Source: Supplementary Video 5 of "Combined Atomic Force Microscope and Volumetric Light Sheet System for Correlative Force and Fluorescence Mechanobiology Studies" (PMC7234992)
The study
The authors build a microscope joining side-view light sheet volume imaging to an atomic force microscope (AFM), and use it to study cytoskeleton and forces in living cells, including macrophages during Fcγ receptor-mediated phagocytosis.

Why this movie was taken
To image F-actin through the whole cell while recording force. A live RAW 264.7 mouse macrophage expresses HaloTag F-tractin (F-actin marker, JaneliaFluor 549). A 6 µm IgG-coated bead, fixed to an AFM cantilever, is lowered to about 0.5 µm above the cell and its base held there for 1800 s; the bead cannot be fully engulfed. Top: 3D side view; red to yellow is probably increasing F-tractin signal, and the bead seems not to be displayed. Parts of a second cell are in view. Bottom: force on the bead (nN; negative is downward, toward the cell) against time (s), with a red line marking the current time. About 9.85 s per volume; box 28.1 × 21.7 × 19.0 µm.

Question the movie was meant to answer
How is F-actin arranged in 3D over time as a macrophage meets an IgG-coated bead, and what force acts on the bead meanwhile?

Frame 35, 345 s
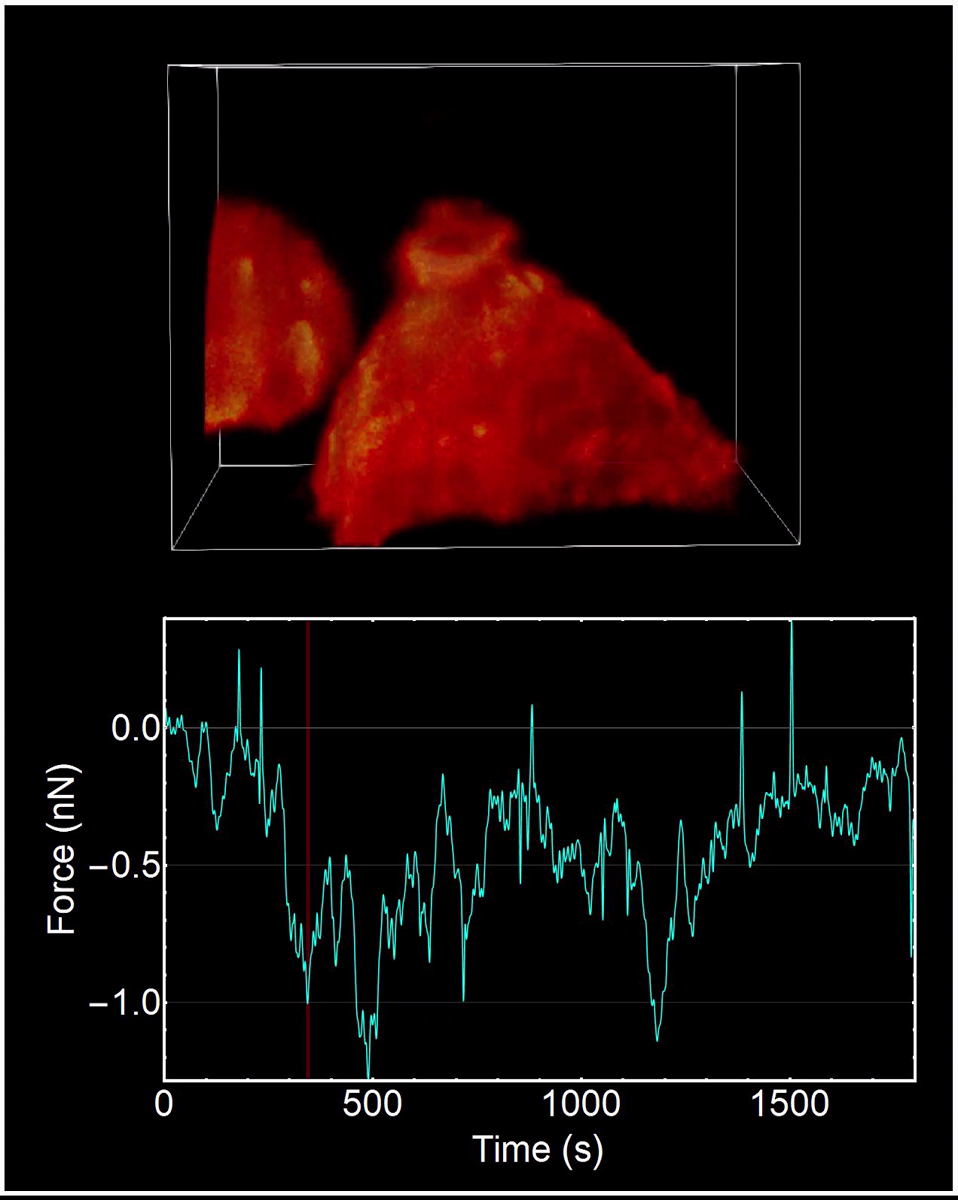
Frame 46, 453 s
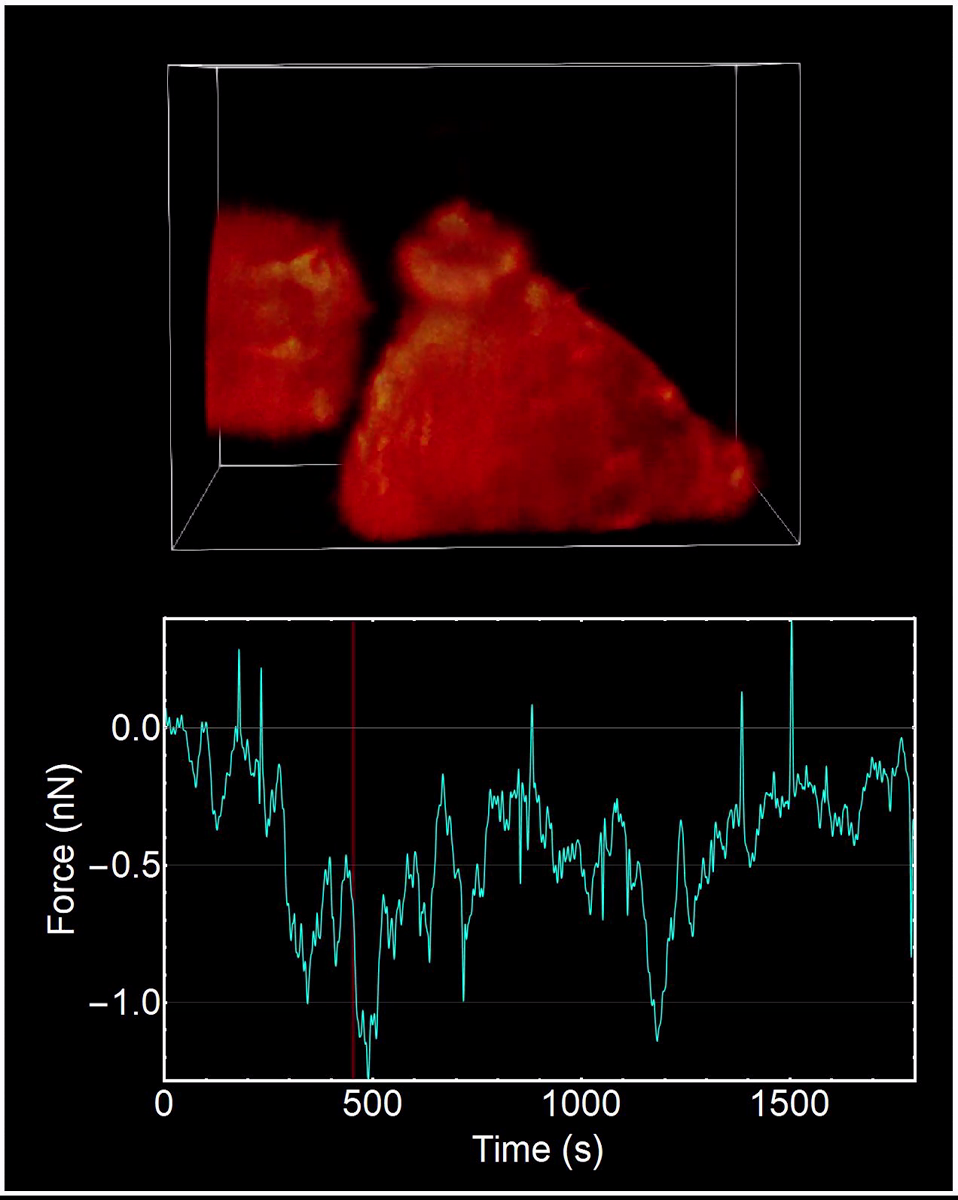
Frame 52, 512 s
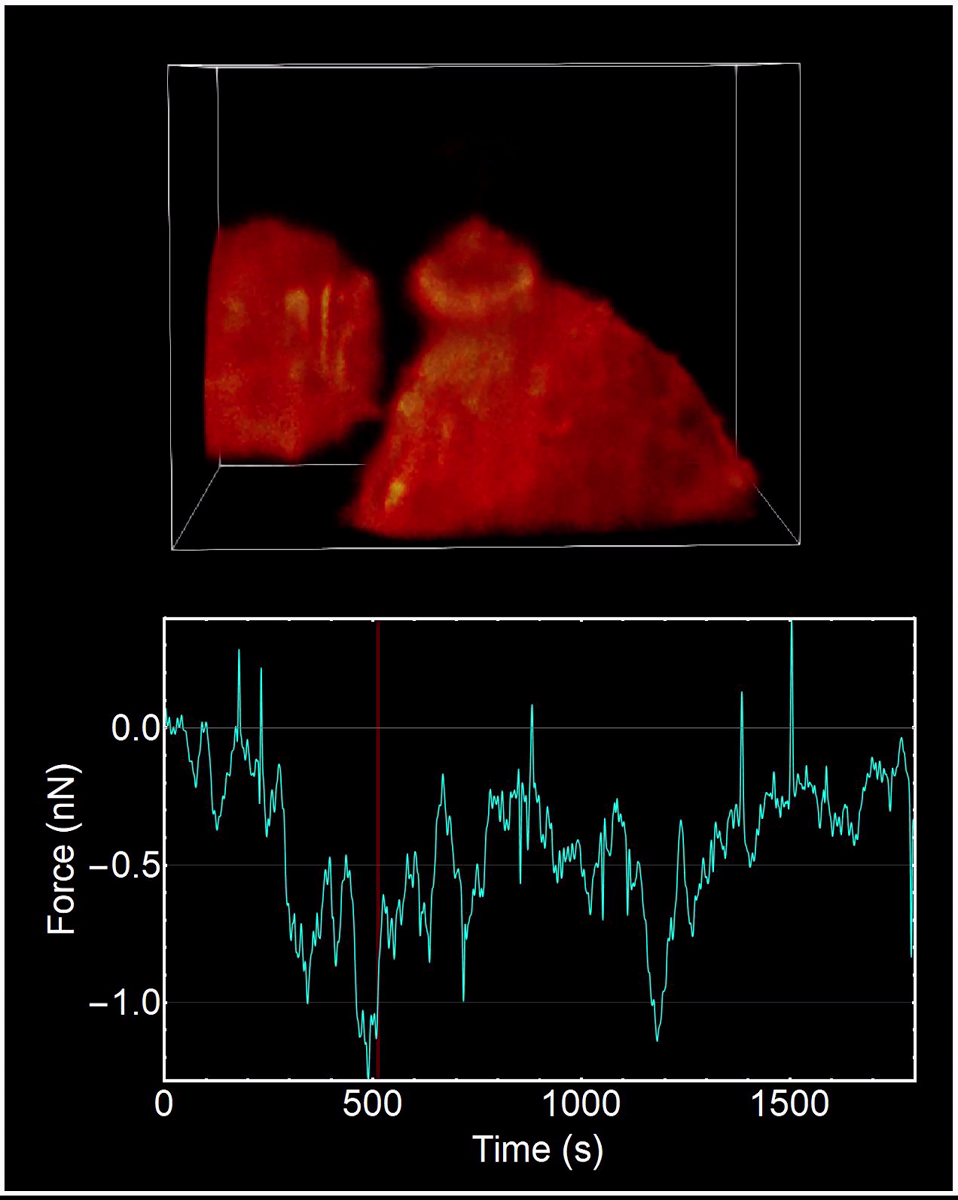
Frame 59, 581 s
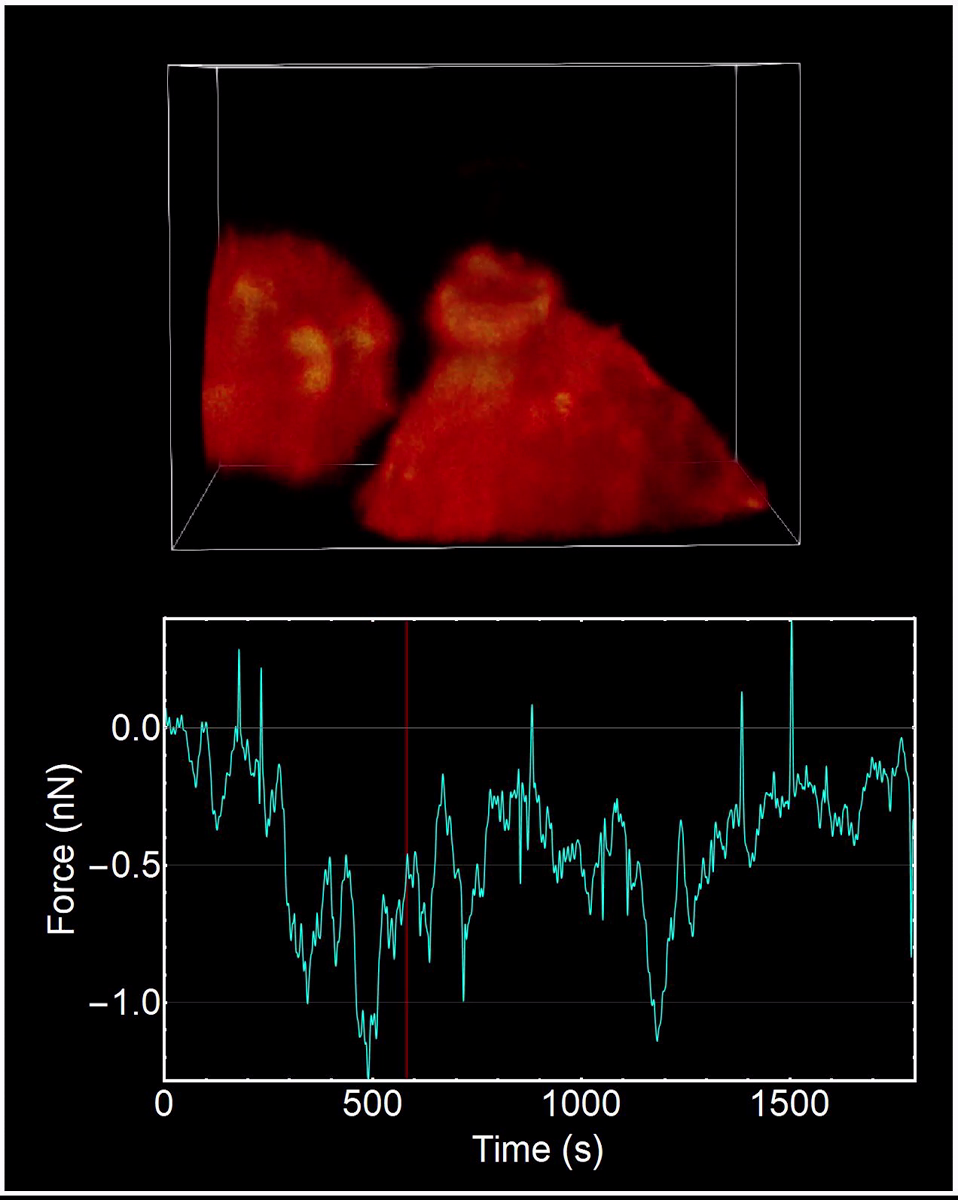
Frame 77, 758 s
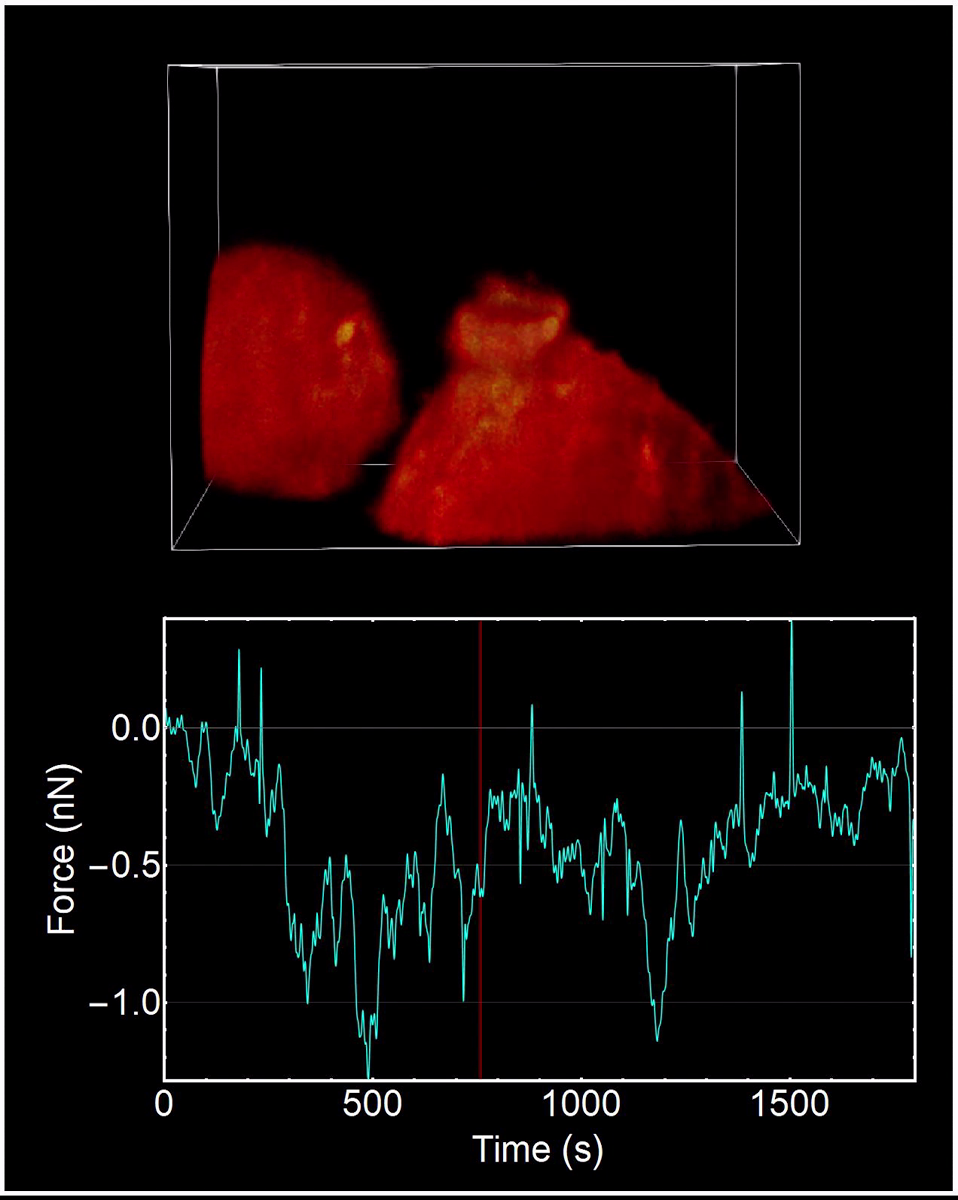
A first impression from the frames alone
Strong pulls recur about every 60 to 90 s, hinting at a contractile rhythm rather than random slips. Seen: force minima noted near 345, 413, 490, 550, 637 and 718 s are 60 to 87 s apart. The early weak dips near 75 and 130 s are 55 s apart, and the late pair near 1183 and 1268 s is 85 s apart. The notes describe bouts but not their spacing. Established: actomyosin systems can pulse through RhoA, calcium or load-dependent feedback. Inference: one cup may repeatedly load and release with a preferred period. Few cycles are available, minima were picked by eye, and slowly correlated noise can look periodic.

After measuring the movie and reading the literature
Macrophage pulls look rhythmic but are probably irregular
In one macrophage, dips in its pull on an antibody-coated bead were 60 to 90 seconds apart for six dips, but this is about what slowly wandering force can produce and no excess at that period was found in two other cells.

The tests that would decide this cannot be run here: raw force from many cells, myosin or ROCK inhibition, a RhoA or calcium reporter, another lever stiffness, and a bead over glass. What follows rests on one plotted trace, with two other cells for comparison.

A macrophage that cannot swallow a bead held on an AFM lever pulls on it in bouts. The first reader saw pulls every 60 to 90 s and proposed a contractile rhythm. The dips are real: 10 of 10 named minima are within about 5 s of their stated times, and the main run, 343 to 715 s, has five intervals of 60 to 89 s.

The step from six dips to a rhythm is not supported. With one rule for the whole record, intervals run from 17 to 252 s. Dip number and spacing match simulated red noise, and a six-dip run at least as even occurs in 11-15% of simulations. In the strong-pull phase the 60-90 s band does not exceed any of three nulls (p=0.22-0.52).

Some measurements go the other way. Against simple AR(1) noise, band-mean power gives p=0.016 for the full record and 0.003 after spike removal, and one window gives p=0.005. Spike-removed dips have 46% of intervals at 60-90 s, p about 0.05. Against noise with a freely bending slope, which AIC prefers by about 8 for this record, all spectral results are ordinary (p=0.16-0.52); that slope may partly reflect the display filter. A weak excess in this cell is thus not excluded, and the bout itself is too short: a 0.2 nN rhythm there would be found only half the time, although 0.1 nN through the whole record would be found 92% of the time.

In 0 of 2 other cells is there a band excess (p=0.28-0.94). Video 3's dips have a median spacing of 72.5 s, but its own red noise gives 66-74 s: such a spacing comes without a clock.

Cup F-actin brightness does not follow force (p=0.63), nor does Video 6 clearly (p=0.11-0.30). Both are weak tests of contraction, and the mechanism is untested.

The paper plots the trace and discusses fluctuation and variable force-actin correlation, not spacing. Oscillating podosomes, 166 s actin rings in frustrated phagocytosis and Rho contraction pulses are known.

My reading: irregular, slowly correlated pulling in this cell, about 80%; a transient real rhythm, about 14%, of which the contractile 75 s case is about 10%.

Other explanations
(1) Short-lived real contractile rhythm near 75 s in this cell: about 14%. For: six dips, CV 0.14; the favourable AR(1) tests listed. Against: depends on null and window; 0 of 2 other cells. Cup F-actin signal does not follow force (r=-0.01 at lag zero; best |r| 0.24, p=0.63; an added 0.5-SD component gives r=0.44). Video 6 brightness gives best |r| 0.30-0.37, p=0.11-0.30, and band ratios 0.55-1.39. These imaging tests are weak: 9.85 s sampling, rendered or colour-mapped display, no myosin, RhoA or calcium marker.
(2) Bond slip or load and release as the cause of a regular spacing: about 4%. Sharp spikes exist, but the display is low-passed at 0.064 Hz, so slip shapes cannot be judged.
(3) Instrument artefact: about 2%. Supplementary Fig. 5c,d shows roughly 0.05 nN at the lowest frequencies (about 0.015 Hz) for a lever on gel, well below the large dips; the 65 s record cannot test slow drift.

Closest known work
Nearest: PMC7234992 (source, opened): the same trace; fluctuation and actin-force correlation reported, spacing not analysed. What is left as new is only a negative check of spacing in 3 cells.
PMC12111861 (review, opened, passages): actin rings in frustrated Fc-gamma phagocytosis alternate expansion and contraction every 166 s; macrophage podosome oscillations of 30 and 44 s; podosome lifetime 50 s in RAW264.7 phagocytic cups. Same receptor or cell line in part; actin imaging, other periods.
PMC10202956 (opened, passages): dendritic-cell podosomes, period about 400 s, oscillation reduced by blebbistatin and Y27632. Same kind of feedback; other cell and structure.
PMC5802837 (opened, passages): macrophage podosome oscillation regulated by LSP1; basal podosomes, not bead force.
PMC7710677 (opened, passages): Rho and myosin contraction pulses in U2OS; no bead.
PMC8585483 (opened, passages): cup forces on soft targets; the words searched found no period.
PMC4709586 (abstract only, not opened): actomyosin droplets oscillating without a remarkable period.

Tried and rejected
Dip picking at fixed prominences; multitaper spectra against three nulls in three windows with injected sines; evenest-run surrogates; leave-band-out null, spike removal and two other cells; AIC between nulls (AR(1) and bending about equal for Videos 3 and 4); cup, body, height and neighbour brightness against force (neighbour best r=-0.47, p=0.13; cup height best r=0.32, p=0.39; band ratio cup 1.71, cup/body 0.99, body 0.66, neighbour 1.36, height 1.95); Video 6 brightness (whole frame, including a burnt-in clock, so rough). A check tracked the box line instead of the cup and is discarded. The 43 s bump was found after the fact and fades with spike removal.

